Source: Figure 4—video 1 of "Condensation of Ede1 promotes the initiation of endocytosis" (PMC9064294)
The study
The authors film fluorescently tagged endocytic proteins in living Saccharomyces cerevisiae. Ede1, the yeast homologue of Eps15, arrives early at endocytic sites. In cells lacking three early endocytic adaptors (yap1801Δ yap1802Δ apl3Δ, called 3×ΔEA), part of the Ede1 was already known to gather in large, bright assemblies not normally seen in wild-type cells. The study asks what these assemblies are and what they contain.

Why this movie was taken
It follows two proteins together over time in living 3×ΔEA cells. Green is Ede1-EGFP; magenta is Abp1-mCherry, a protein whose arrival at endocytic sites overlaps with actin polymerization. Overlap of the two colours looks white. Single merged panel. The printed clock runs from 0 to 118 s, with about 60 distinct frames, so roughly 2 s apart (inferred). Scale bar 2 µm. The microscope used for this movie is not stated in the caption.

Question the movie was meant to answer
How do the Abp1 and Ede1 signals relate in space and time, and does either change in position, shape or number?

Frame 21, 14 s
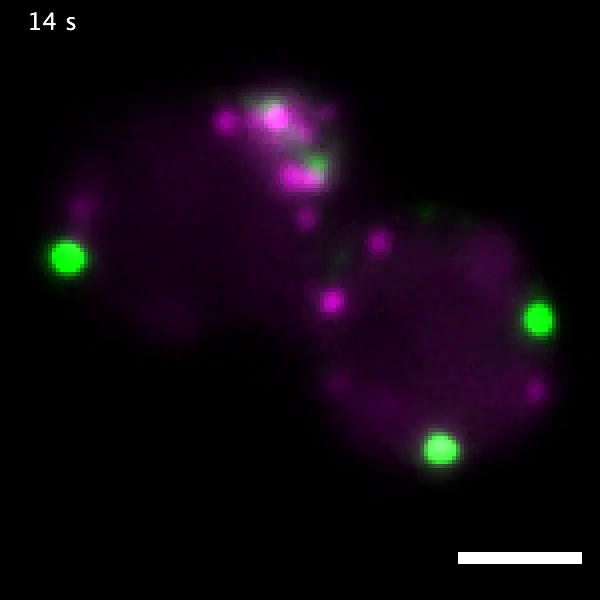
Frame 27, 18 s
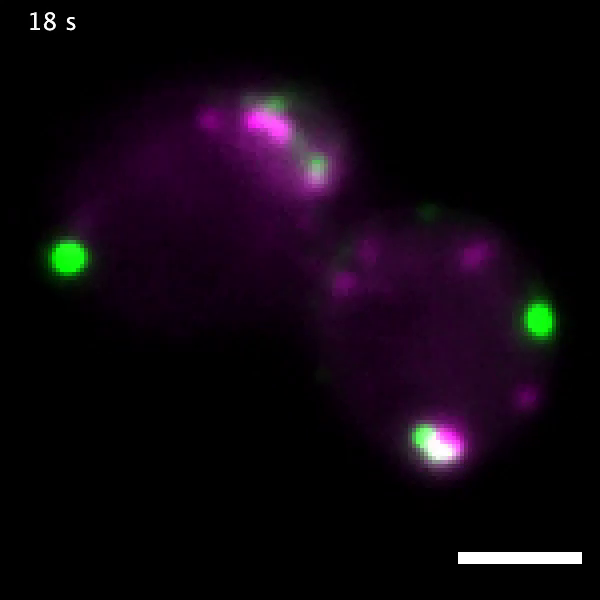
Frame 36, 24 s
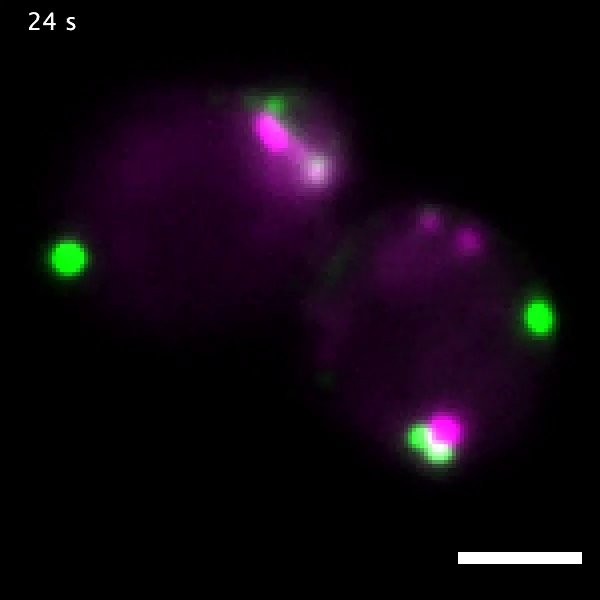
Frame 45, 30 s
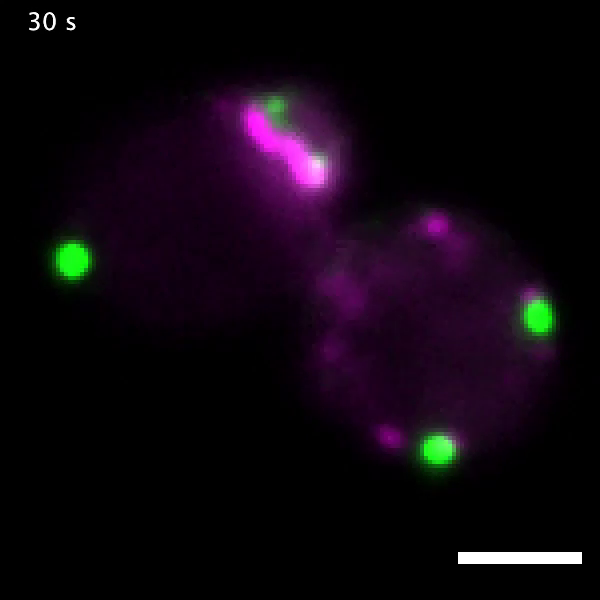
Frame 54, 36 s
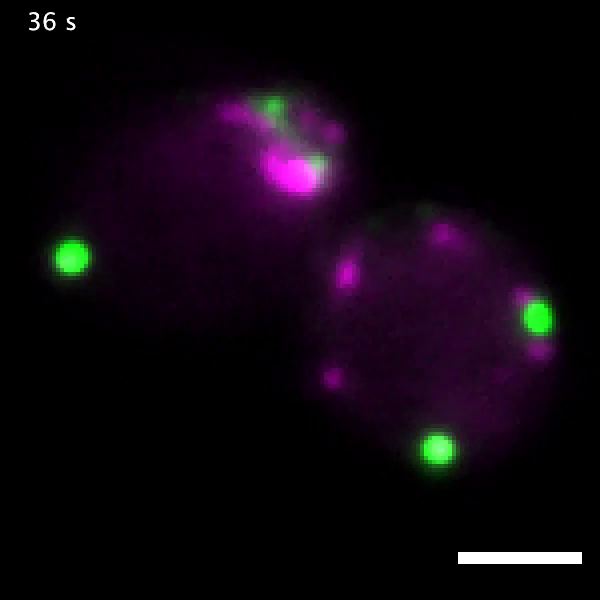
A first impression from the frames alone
The Ede1 body is split into two lobes by a strong actin burst and recoils within seconds, with the actin-free lobe doing the moving. Frames: Abp1 rises over the assembly from 14-16 s. By 18-20 s the Ede1 has two touching lobes; the Abp1-covered lobe holds the original place and an Abp1-free lobe sits about 0.4 µm away. As Abp1 fades at 26-28 s, one round body is restored. Inference: actin pushes or squeezes a deformable, liquid-like body, and surface tension then restores it, so the assembly would act as an in-cell force sensor. Pulling on the covered part would predict movement of the opposite lobe. A second Ede1 structure entering and leaving focus remains possible.

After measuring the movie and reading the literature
Actin burst briefly splits a protein droplet
In one yeast cell, one bright clump of the endocytic protein Ede1 splits into two touching halves for about 10 seconds during a burst of the actin marker Abp1 and then becomes round again; the authors already show this event and suggest that actin causes it.

The decisive tests, blocking actin and imaging in 3D without saturation, cannot be run on this file. What follows describes one event in one body of one cell.

In yeast lacking three endocytic adaptors, Ede1 collects in bright long-lived condensates. The first reader saw one split during an Abp1 burst and become round again. That is real. Abp1 covers the body at 14-16 s while Ede1 is still round; at 18-26 s Ede1 is elongated, up to aspect ratio 2.19, and at 28 s it is round at 1.04. Green alone shows two lobes, and colour bleed from Abp1 is at most 26 grey levels. Fits place the lobes 0.34-0.44 µm apart, near equal, with summed flux about 10% above the single body. The clipped raw sum rises 21%, so a second body from another plane is unlikely but not excluded.

The counts narrow the claim. Of four Abp1 episodes over two bodies, one gives a full split; one is a partial elongation at the end of the film; two give none, including a strong one on the right body. Elongation occurs in 6 of 17 Abp1-high frames and 0 of 163 Abp1-low frames, but all six come from the same body. Here elongation was never seen without Abp1, while Abp1 did not suffice for it.

The reader was right about which lobe moves: one stays within about 0.05 µm, the other travels about 0.4 µm, and the left cell's body barely drifts. But the stationary lobe is only partly covered; Abp1 sits inward of it, in the notch, and travels inward. Figure 4C likewise has Abp1 between separating lobes. This suits wedging, yet the centroid test gave no movement away from Abp1, even in this event. Pulling or one anchored lobe remain open. A force sensor would need calibrated force and a resolved recoil; 2 s sampling gives neither.

Other movies opened lack Abp1. The one-hour Ede1 movie has one brief two-lobed frame.

The paper reports the event itself: the caption describes Abp1 recruitment with apparent fission and subsequent fusion, and the text proposes force from actin filaments. Figure 4 supplement 1 finds no membrane stain in condensates, and Figure 2 shows liquid-like recovery. Actin deforming droplets is also known in reconstitution. What remains new is measured detail from one event: a lag of about 4 s, near-equal division and the moving lobe. It may help design a pushing-versus-pulling test, but is not a new phenomenon.

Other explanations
1. A second Ede1 body enters and leaves focus (about 12%). Against: the fitted sum rises only about 10%, and the original is replaced by two half-size lobes. For: saturation, one plane, and a 21% rise in the clipped sum. Needs 3D imaging; not possible here. 
2. Pulling by an inward-moving Abp1 patch (about 35% as force mode). For: Abp1 moves inward at 20-28 s, the moving lobe goes partly inward, and the centroid test does not favour pushing. Against: Abp1 does not lie on the moving lobe. 
3. Two pre-existing bodies, stacked along the optical axis, that come apart in projection and touch again (about 15%). One-lobe bleaching would decide; not available. 
4. Display artefact (below 3%). Tested: isolated Abp1 patches away from Ede1 give at most 26 green grey levels, while both lobes exceed 248; green alone shows both. 
5. Drift or repeated frames: excluded. 
6. Actin only reports a division caused otherwise (about 10%). Abp1 leads, but one event cannot show cause.

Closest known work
Nearest: PMC9064294 (opened), the same movie, same event, same actin-force proposal. Left over: the lag, near-equal division and lobe geometry, measured in one event. 
PMC13039813 (opened, passages): actin deforms VASP, lamellipodin and RGG droplets against surface tension; it cites Eps15-Lifeact droplets. Same principle, but reconstitution and simulation with bundling from within, not yeast Abp1 patches. 
PMC10792233 (opened, passages): Ede1 phase separation and Abp1 patches under stress; no fission in the passages read. 
PMC10191439 (abstract only): stress-granule shape fluctuations; no actin burst. 
Wilfling et al. 2020, cited in the source for autophagy of these bodies: not found in open access, not opened.

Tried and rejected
A general 'body moves away from Abp1' rule: failed in the centroid test, including in the splitting event. A general 'Abp1 deforms condensates' rule: 1 of 4 episodes gives a full split; correlations for the other two bodies are near zero. The left body is a weak control because it never carries Abp1. Drift, frame repeats and colour bleed were checked and do not explain the lobes. Fitting a recoil time was rejected: 2 s sampling gives only an upper bound. In Fig. 1-video 1 high aspect ratios in the left cell after frame 250 come from an out-of-focus ring and were discarded. Fig. 3-video 1 and Fig. 9-video 2 carry other constructs or conditions and were only viewed.

